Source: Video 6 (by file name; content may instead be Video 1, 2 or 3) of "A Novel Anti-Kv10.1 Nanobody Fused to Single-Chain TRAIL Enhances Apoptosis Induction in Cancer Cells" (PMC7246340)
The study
The authors fuse antibody fragments against the potassium channel Kv10.1 (a nanobody, VHH-D9, or a mouse-derived fragment, scFv62) to scTRAIL, a single-chain form of the death ligand TRAIL, and test them on human cancer cells in flat culture and in spheroids.

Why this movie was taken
It belongs to a set of six of Capan-1 (human pancreatic cancer) spheroids, alone or mixed with RLT-PSC stellate cells, untreated or given 3 ng/ml of either fusion. By number it is the mixed spheroid with VHH-D9-scTRAIL, but the stellate cells should be red (mCherry) and the sample frames show no red, so it may be a Capan-1-only spheroid; the treatment is then unsure. Treatments were given with cycloheximide. Green reports caspase 3/7 activity (dye released onto nuclear DNA); grey is transmitted light. IncuCyte imaging, single panel, 24 h from onset of treatment; printed clock day 0, 0:00 to day 1, 0:00. Scale bar 300 µm; printed field 1.70 x 1.27 mm.

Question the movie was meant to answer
Does caspase 3/7 activity appear in the spheroid over 24 h, and if so when and where, and does the spheroid change in form?

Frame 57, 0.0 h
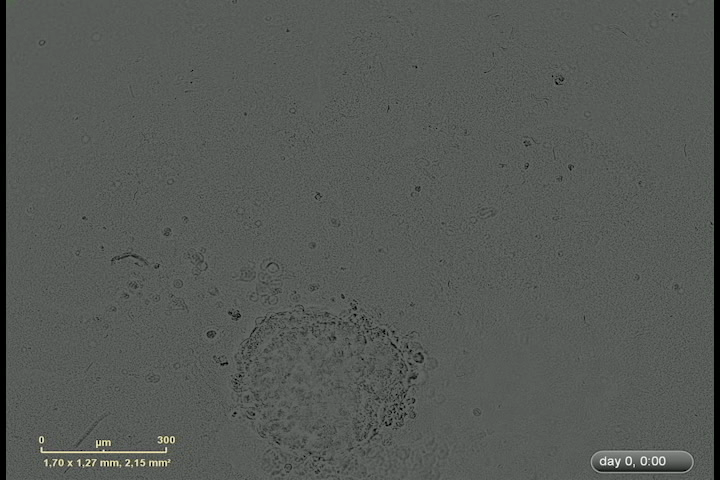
Capan-1 pancreatic cancer cells have gathered into a spheroid roughly 0.4 mm across, a small tumour model in which cell-cell adhesion holds the mass together and a drug must penetrate from the rim inward. The opening title names the treatment as scFv62-scTRAIL at 3 ng/ml: an antibody fragment that docks on Kv10.1 at the cell surface and presents scTRAIL to the death receptors. In other cells, TRAIL clusters DR4/DR5, recruits FADD and caspase-8, and so activates caspases 3 and 7, directly or through mitochondria. Cycloheximide blocks synthesis of short-lived inhibitors such as c-FLIP, lowering the threshold for death. The reporter is cleaved by caspase 3/7 and its dye then binds nuclear DNA, so signal marks cells already committed to execution.

At the first time point no caspase 3/7 signal is detectable, in the spheroid or in the cells around it. This is a weak baseline, because drug and reporter may only just have been added. The spheroid is rounded and cohesive, with a fairly distinct border, though rounded cells sit loosely along its rim, an out-of-focus sheet of loose cells lies against its lower flank, and single cells and debris lie nearby. These were probably never incorporated or had already been shed, so they are not evidence of drug action. No mCherry is visible, so this is most likely a spheroid of Capan-1 cells alone.

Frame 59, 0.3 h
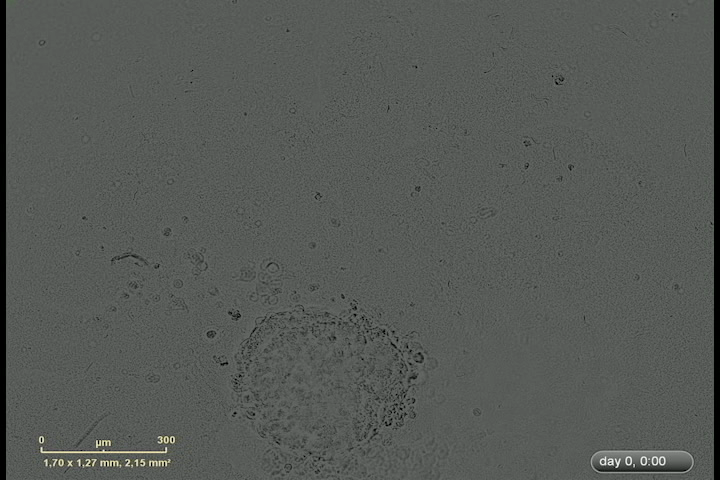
The spheroid cannot be said to have done anything yet. The printed clock still reads day 0, 0:00, and the rim cells, shed cells and debris all keep exactly the same positions and outlines, so this is the same acquisition held over several video frames. The absence of caspase 3/7 signal is therefore still the starting state of the Capan-1 cells, and not evidence that they resisted treatment for twenty minutes.

The held view shows a cohesive mass with loosely attached rounded cells at its rim, none of them reporting executioner caspase activity. With scFv62-scTRAIL now in the medium, receptor clustering and caspase-8 activation would have to come before any reporter cleavage. In flat prostate cancer cultures, the related scFv62-TRAIL with cycloheximide took cells from early apoptosis to membrane failure over about 20 h (PMC3179451), so silence at the start is expected whether or not the drug will work.

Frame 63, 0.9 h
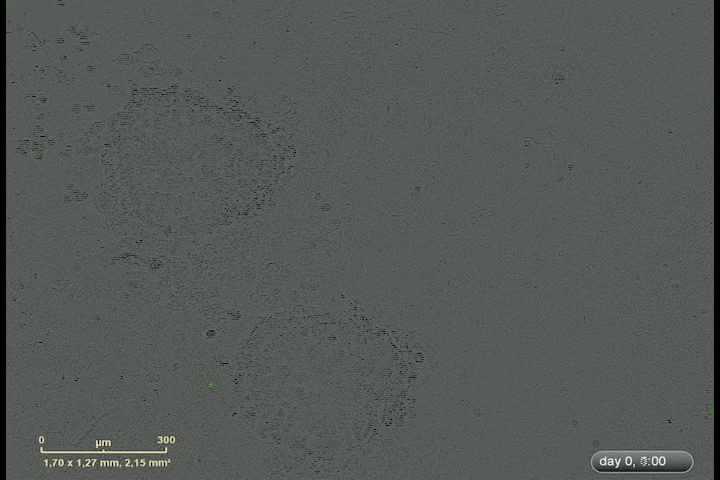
The spheroid has probably not travelled; the view of its well has shifted by about 0.6 mm. Two moments are interlaced here, as the overlapped hour digit shows, so the old and new views appear together as two striped outlines. The loose cells and debris around the spheroid are displaced with it and roughly keep their arrangement, which a spheroid sliding over a still floor would not produce. The plate was probably taken out and reseated between scans, perhaps while reagents were added; Capan-1 cells could not crawl that far as a mass so quickly.

The first caspase 3/7 signal may belong to the later moment. It comes from a few isolated spots: one roughly 0.6 mm from the spheroid, one at the far edge of the field and a very faint one among the loose cells beside the rim. These are probably single detached cells, which have lost matrix and neighbour contacts and are fully exposed to any drug. Background death could look the same. The spheroid itself shows no clear signal, and its outline is too mixed to judge any loosening.

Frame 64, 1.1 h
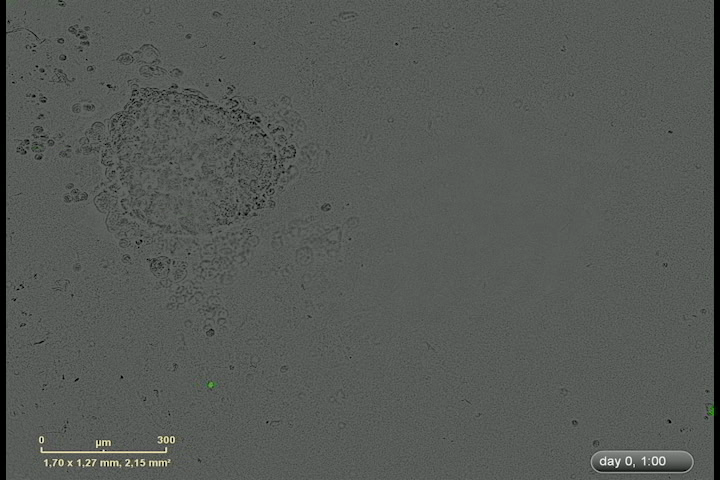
The spheroid is the same cohesive body in a new field of view, so nothing suggests that it divided, slid or broke loose. At the printed 1:00 the scattered cells beside its rim and the blurred sheet of loose cells below it still accompany it, as they did before the shift, so the sheet was not dragged off by any movement. Rounded cells and thin-walled bulges, probably swollen single cells or large blebs, cling to the rim. None of this is yet evidence of death.

Executioner caspases are now clearly active in two isolated spots far from the spheroid, with a faint one among the detached cells beside it. The dying cells are therefore mostly outside the mass. A barely visible trace in the spheroid's lower part is too weak to count. One hour is early for scTRAIL with cycloheximide, and the control Capan-1 spheroid of this set already has scattered positive cells at the same time, so these deaths are better read as background in stressed, detached cells than as drug action.

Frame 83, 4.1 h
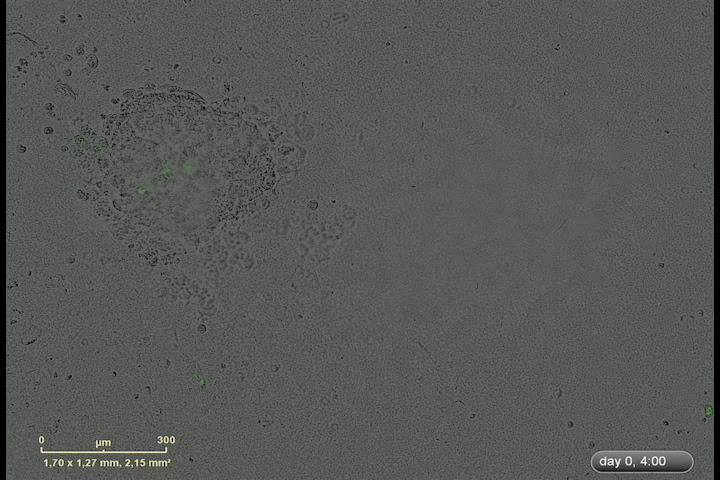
Caspase 3/7 activation has now reached cells within the spheroid's outline. Two faint foci lie there at the printed 2:00, a brighter one appears at 3:00, and at 4:00 there are three, with weaker signal near the rim. The dying cells are therefore no longer mostly outside the mass. They are still few and scattered, as expected if each cell crosses its death threshold independently. In this projected view they could lie on the spheroid's upper or lower surface, so they do not show drug penetration. They also cover well under 1% of the outline at 4:00, against roughly 6% in the control spheroid at the same hour, so nothing here yet exceeds background death.

The spheroid keeps its size, but its border becomes less distinct, mainly below and on the flank beside the loose-cell sheet, where granular cells replace the smooth edge. Weakening adhesion could explain this, though a change of focus probably contributes. Meanwhile a faintly positive cluster among the detached cells moves roughly 100 µm to the rim after 2:00, perhaps pulled by adhering neighbours or carried by flow. The distant spot in open medium fades, possibly as its DNA disperses.

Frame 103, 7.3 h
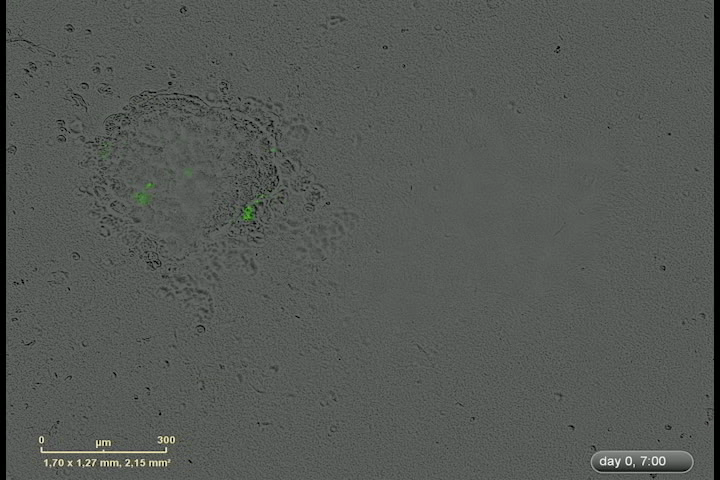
Caspase 3/7 activation is now building locally, strongest in a patch of cells at the rim beside the loose-cell sheet. A faint streak there at 4:00 becomes a bright focus by 5:00 and then a compact cluster, with weaker signal strung along the border by 7:00. Neighbouring cells are probably crossing the death threshold one after another; rim cells have the best access to drug. On the opposite rim, where the positive detached cells had drifted in, signal also strengthens at 6:00 before weakening. Even so, signal covers under 2% of the outline, less than in the control spheroid at this hour, so background death remains the simpler reading.

Activity elsewhere turns over rather than spreading. One inner focus brightens and broadens, another disappears by 6:00 and a third weakens by 7:00, probably through nuclear breakup or movement out of focus. The distant spot in open medium is gone by 5:00, so lost signal is not recovery. The one at the field edge drops out of view at 5:00 with a small shift and is absent when that edge returns by 7:00.

The spheroid keeps its overall size, but many rounded rim cells and bulges give way to a loose, ragged fringe around a still cohesive core. This fringe mostly lacks caspase signal, so loosening adhesion or outward spreading could explain it as well as death.

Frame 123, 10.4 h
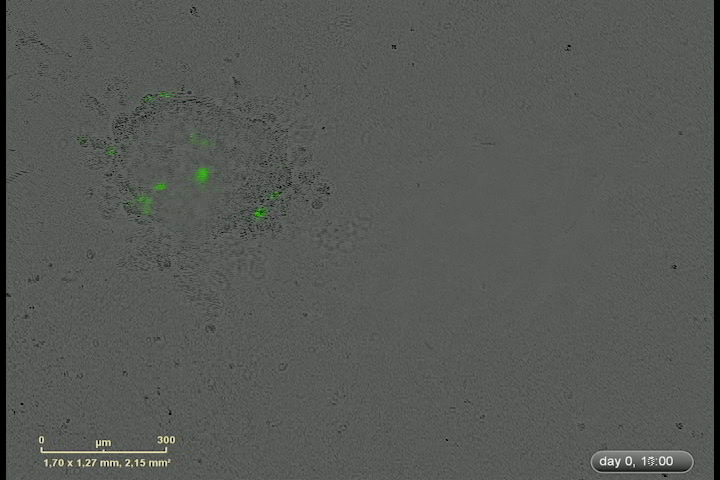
Caspase 3/7 activation is now recruiting cells at separate sites in and around the spheroid, rather than spreading as a wave from the rim patch beside the loose-cell sheet. That patch stays bright but grows no further, and by 10:00 is mainly one compact focus with a weaker neighbour. New signal appears at 8:00 inside the outline above the centre and on the upper rim, where it becomes two foci by 10:00, and a small detached cell or clump also turns positive. Scattered onset fits cells crossing the threshold independently: in other cells treated with TRAIL, survival or death depends on how fast initiator caspase activity rises in each cell (PMC4461398).

The faint central focus brightens steadily through 10:00, so its weakening an hour before was not irreversible nuclear loss. Its blur suggests cells above or below the focal plane, so it does not prove death in the core. Signal is nonetheless already denser over the middle of the outline than around its rim.

The core remains cohesive and similar in size. Its lower border looks less continuous beside loose cells, which a focus change or overlying cells could explain. Most cells still lack signal, and the control spheroid shows more at this hour. The latest view mixes 10:00 and 11:00, so its streaked texture says nothing about breakdown.

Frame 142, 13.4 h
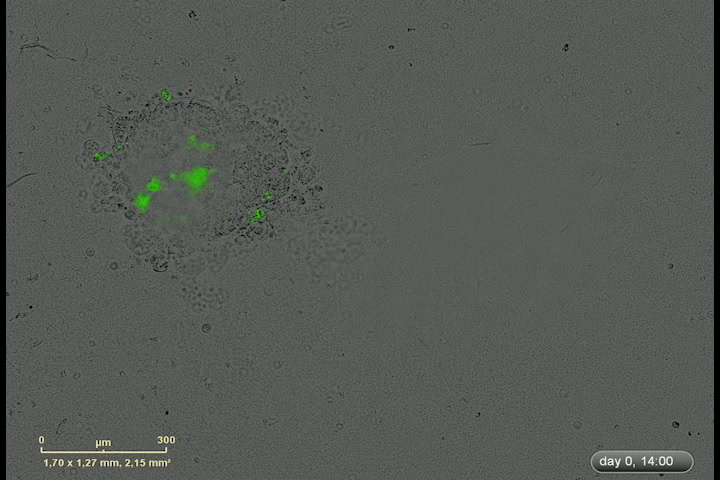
Caspase 3/7 activation is now growing most within the spheroid's outline rather than at the rim patch beside the loose-cell sheet. The central focus widens from roughly 40 to 70-100 µm between 11:00 and 14:00 and becomes irregular, with a small satellite focus beside it. Blur exaggerates its size, but the changing shape suggests that several neighbouring cells have joined in, perhaps because they share drug exposure or local stress. It could still lie on the upper or lower surface, so death in the core remains unproven.

On the opposite flank, diffuse signal condenses into a bright focus by 12:00 and its neighbour brightens, probably as more reporter dye binds DNA. Faint new signal appears near the lower border at 14:00. The older rim patch persists without clear growth, so activation remains staggered between sites.

Rounded, swollen-looking cells crowd the fringe, mostly without signal, while the core keeps its size. Death is accumulating without collapse of the spheroid. Signal covers only about 8% of the outline at 14:00, roughly half of what the control spheroid shows, so a drug effect is still not visible.

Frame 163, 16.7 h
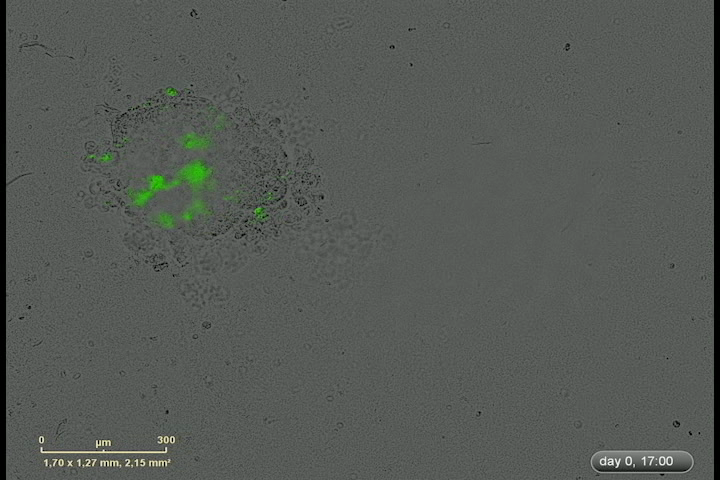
Caspase 3/7 activation is now filling gaps between separate sites inside the spheroid's outline. The faint signal near the lower border resolves into two foci by 15:00, and both brighten and broaden by 17:00. The two foci on the flank away from the loose-cell sheet merge by 16:00 and connect with the central focus by 17:00. Together they partly enclose a patch roughly 80 µm across that remains without signal. More neighbouring cells have probably crossed the threshold, although labelled DNA dispersing from dead cells, or blur, could also bridge the gaps.

The focus above the centre brightens, and faint signal appears beyond it toward the upper rim, while the patch beside the loose-cell sheet persists without growing. Early activation at the rim therefore did not predict where death would accumulate. In spheroids of other cancer cells, stressed inner cells carry more TRAILR2 and are the most TRAIL-sensitive, once less sensitive layers no longer shield them (PMC7560834), which is one possible reason.

A rounded two-lobed clump below the spheroid loses its sharp outline between 16:00 and 17:00 without caspase signal, but both lobes can still be made out, so a focus change is more likely than rupture. The core keeps its size, and its lower edge looks continuous.

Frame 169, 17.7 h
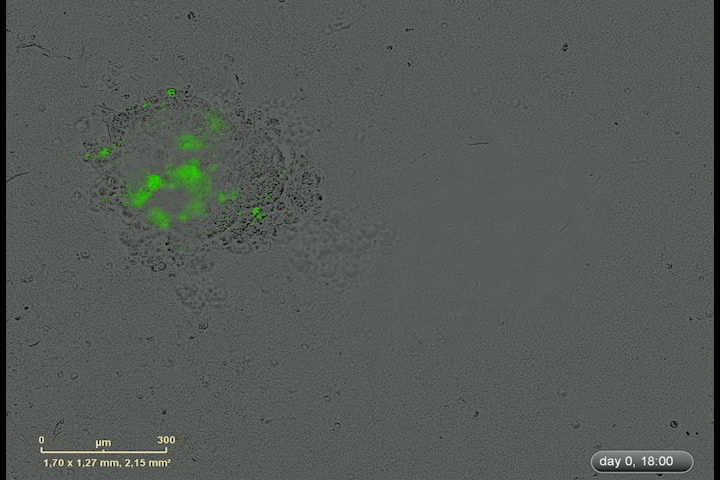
The spheroid is adding caspase 3/7-active cells on several sides of the existing cluster between 17:00 and 18:00. The faint signal near the upper rim becomes a distinct diffuse patch, the lowest focus brightens and widens, and a small focus strengthens toward the older rim patch. Signal also fills in between the central focus and the lower border, while the enclosed patch stays largely negative. Its cells may be alive, out of focus, or already dead and no longer fluorescent. The thin bridge from the centre to the flank away from the loose-cell sheet becomes more diffuse, which fits dispersing labelled DNA or a focus shift better than a stable chain of dying cells.

One positive cell at the upper rim changes from a compact spot to a segmented, ring-like signal, possibly chromatin condensation or nuclear fragmentation. The older rim patch still does not expand. The core keeps its size and cohesion, so activation continues without visible collapse. Signal now covers about 19% of the outline, the first hour at which it matches the control spheroid, whose own signal has levelled off.

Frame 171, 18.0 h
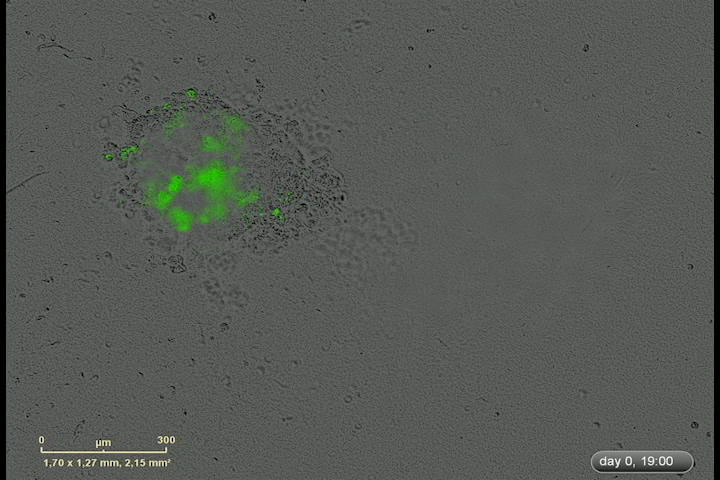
The spheroid is still recruiting caspase 3/7-active cells, most strongly around the centre. Between 18:00 and 19:00 the central focus brightens and widens toward the lower border, and the lowest focus broadens. Diffuse signal also appears just inside the upper rim on the flank away from the loose-cell sheet, where there were only faint traces an hour earlier. More cells there have probably crossed the threshold, though part of the gain could come from a change in focal depth, since the lower border also blurs. Coverage rises to about a quarter of the outline, now above the control spheroid's 18-19%, so this is the first hour in which treatment could be adding to background death.

The two foci on that flank sharpen, and their thin bridge to the centre fades, so that bridge was not a stable chain of dying cells. The enclosed patch stays negative. The older rim patch shrinks to a compact spot, and the ring-like cell at the upper rim dims, perhaps as labelled chromatin breaks up.

Background specks shift with the spheroid, so it has not migrated. Its core remains cohesive and similar in size.

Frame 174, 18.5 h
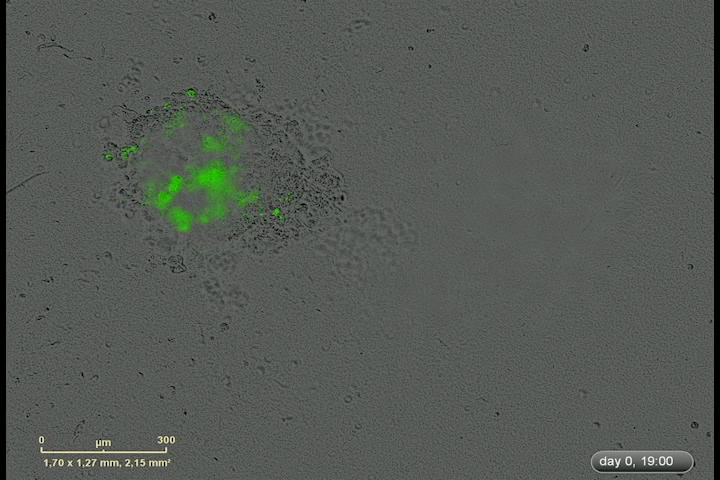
The spheroid shows no new biology here: the printed clock still reads 19:00, and every caspase 3/7-positive focus, rim cell and background speck is unchanged, so this is the same acquisition held on screen. The steady signal therefore does not mean that caspase activation has reached a plateau.

The held view does make the state at 19 hours clear. Signal within the outline is mostly broad and soft-edged, while positive cells at the rim are small and sharp. The inner cells therefore probably lie at a different height from the focused rim, or their light is scattered by overlying tissue; either way, their depth is unknown and the signal area overstates the number of dying cells. The granular flank beside the loose-cell sheet carries little signal, and its cells are in sharper focus than the rest of the spheroid. They could be alive, could have died earlier and lost labelled DNA, or could simply form a thinner layer with fewer cells in the light path, and this view cannot separate these.

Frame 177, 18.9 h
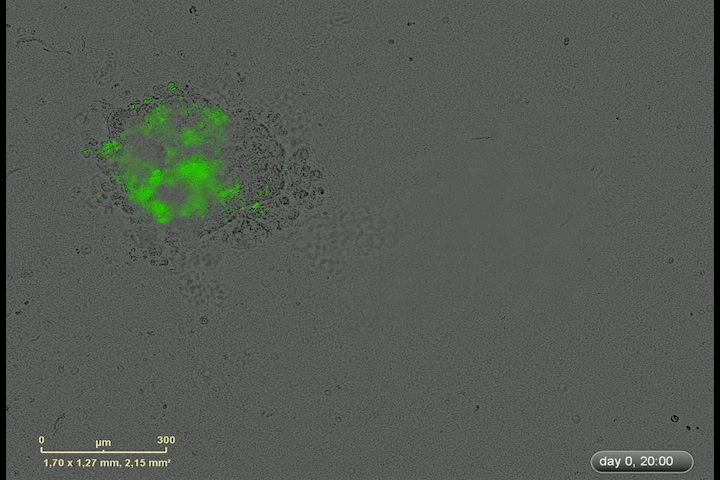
The spheroid has made its widest hourly gain in caspase 3/7 signal so far, from about 26% to 39% of its outline, while the control spheroid stays near 18% over the same hour. Between 19:00 and 20:00, the separate patches beneath the upper rim brighten and widen toward one another, and the lower foci join into a nearly complete ring around the enclosed negative patch. On the flank away from the loose-cell sheet, small positive spots at the rim become a larger cluster, and diffuse signal now reaches inward from it. Many cells in different places have probably crossed the threshold, or activated earlier and are still accumulating DNA-bound dye. The older rim patch does not grow, which argues against a uniform gain in brightness, but a change of focal depth probably contributes.

The granular flank remains mostly negative. A thin curved border appears around part of it, close to where the rim lay at the start, so the core there is intact and the loose fringe lies outside it. The spheroid has not collapsed, and background specks shift with it, so it has not migrated.

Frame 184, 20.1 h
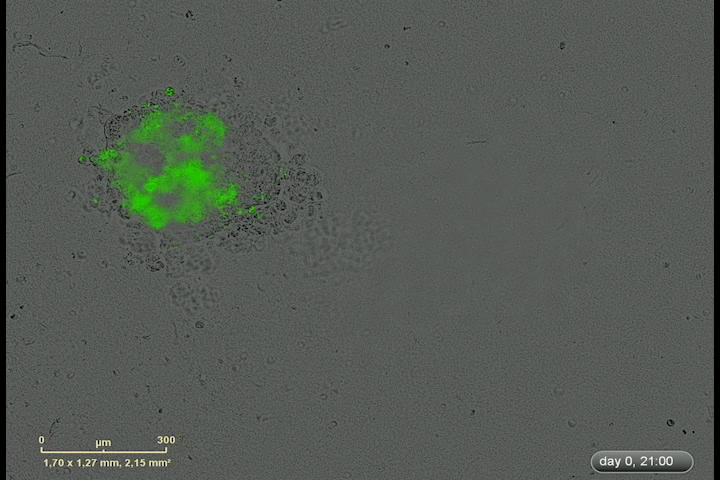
The spheroid is now joining its caspase 3/7-active areas into an almost continuous field. Between 20:00 and 21:00, signal thickens between the patches beneath the upper rim and links them more fully with the lower ring. The enclosed negative patch narrows from roughly 75 to 55-60 µm, and a second negative patch nearer the flank away from the loose-cell sheet becomes more clearly outlined. Additional cells have probably activated caspases, although dispersing labelled DNA and blur could also fill these gaps. The negative patches may hold living cells, or dead cells that no longer fluoresce.

The focus beside the older rim patch brightens and spreads while that patch dwindles to small spots, so activation remains staggered. The positive cell above the upper rim is bright again, with a mottled signal inside a rounded outline, which is compatible with nuclear breakup inside a cell that has not dispersed.

The granular flank stays mostly negative. Its curved border is fainter, consistent with a focus change, and the spheroid keeps its size.

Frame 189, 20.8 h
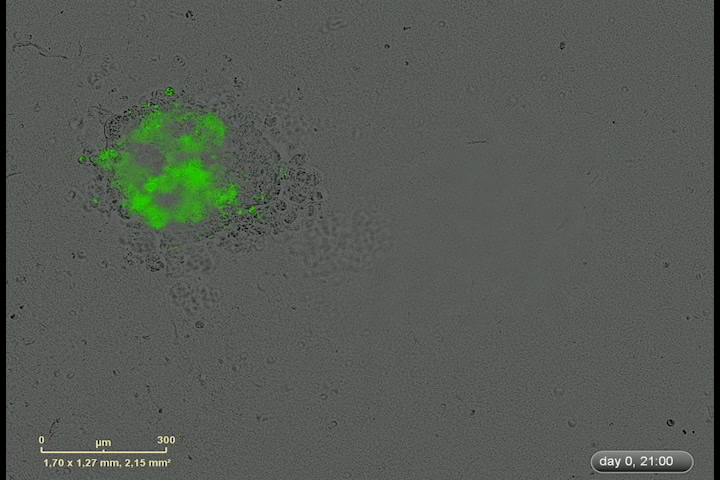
The spheroid shows no new activity here: the printed clock still reads 21:00, and every caspase 3/7-positive area and rim cell is unchanged, so this is the same acquisition held on screen. The steady signal is not evidence that recruitment has stopped.

By 21 hours, signal covers about half of the spheroid's projected outline, and roughly three quarters of its central part, although blur means this is not the fraction of dying cells. The granular flank remains mostly negative, so activation is strongly lopsided. Cells there may differ in drug exposure or sensitivity, may have died earlier and lost labelled DNA, or may form a thinner layer.

The detached cell above the upper rim holds several bright pieces within one rounded outline. This fits a nucleus broken into fragments still enclosed by the cell, as in apoptosis elsewhere.

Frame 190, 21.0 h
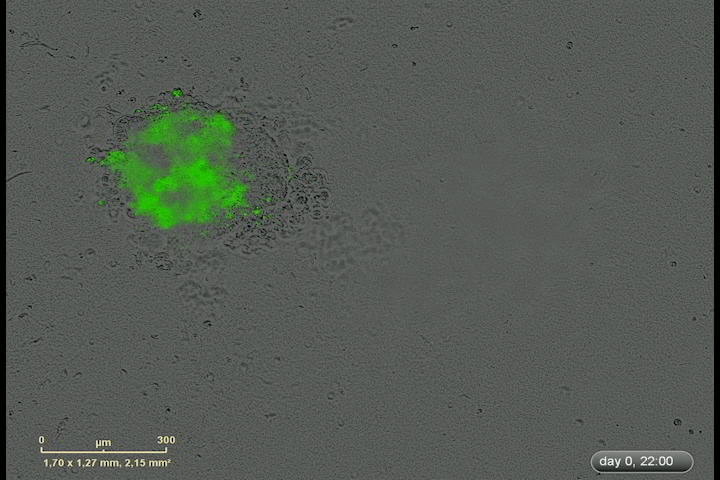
The spheroid is now adding caspase 3/7 signal mainly by filling gaps within its active region, which hardly extends outward between 21:00 and 22:00. The enclosed negative patch takes on a dim, diffuse signal, the patch nearer the flank away from the loose-cell sheet narrows, and a small gap beneath the upper rim partly fills. The focus beside the older rim patch now merges broadly with the central field. More cells at these sites have probably activated caspases, though dispersing labelled DNA or a change in focal depth could produce the same diffuse filling.

The granular flank gains only faint specks, so activation remains lopsided. Its curved border is clear again, which suggests that a coherent edge persists there and that its earlier fading was due to focus. The positive cells just outside the rim, above and on the far side, look more irregular, perhaps from continued fragmentation. The spheroid keeps its overall size, and background specks shift with it.

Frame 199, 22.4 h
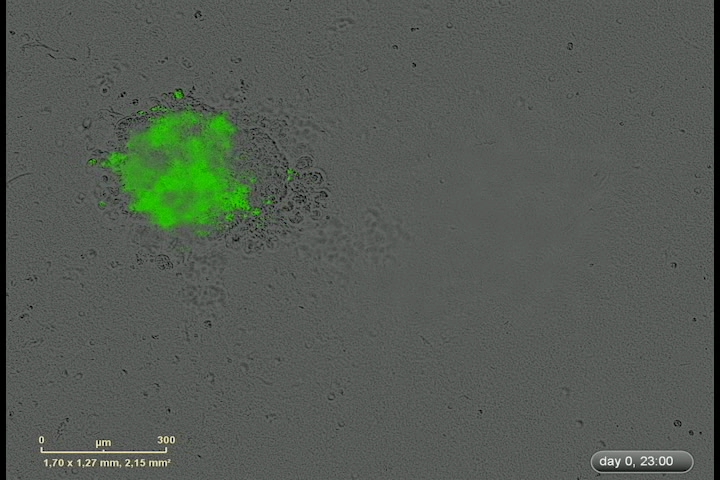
The spheroid is still raising caspase 3/7 signal inside its active region, which is approaching continuous coverage in projection. Between 22:00 and 23:00 the enclosed patch shrinks to a small dim area, the column joining it to the upper rim brightens, and the gap on the flank away from the loose-cell sheet partly fills. Gaps on both sides are closing, so neighbouring cells have probably continued to activate caspases one by one. However, rising dye-DNA signal in cells already counted, or dispersed DNA and blur, would look similar.

Cells at the curved border of the granular flank now contribute: a barely visible speck there becomes a small cluster of bright pieces beside rounded, unlabelled cells. Faint signal also strengthens just beyond the lower border. These sites show that activation is not confined to the central field, yet most of the granular flank remains negative. The spheroid keeps its size and cohesion, so widespread caspase activity has still not produced collapse.

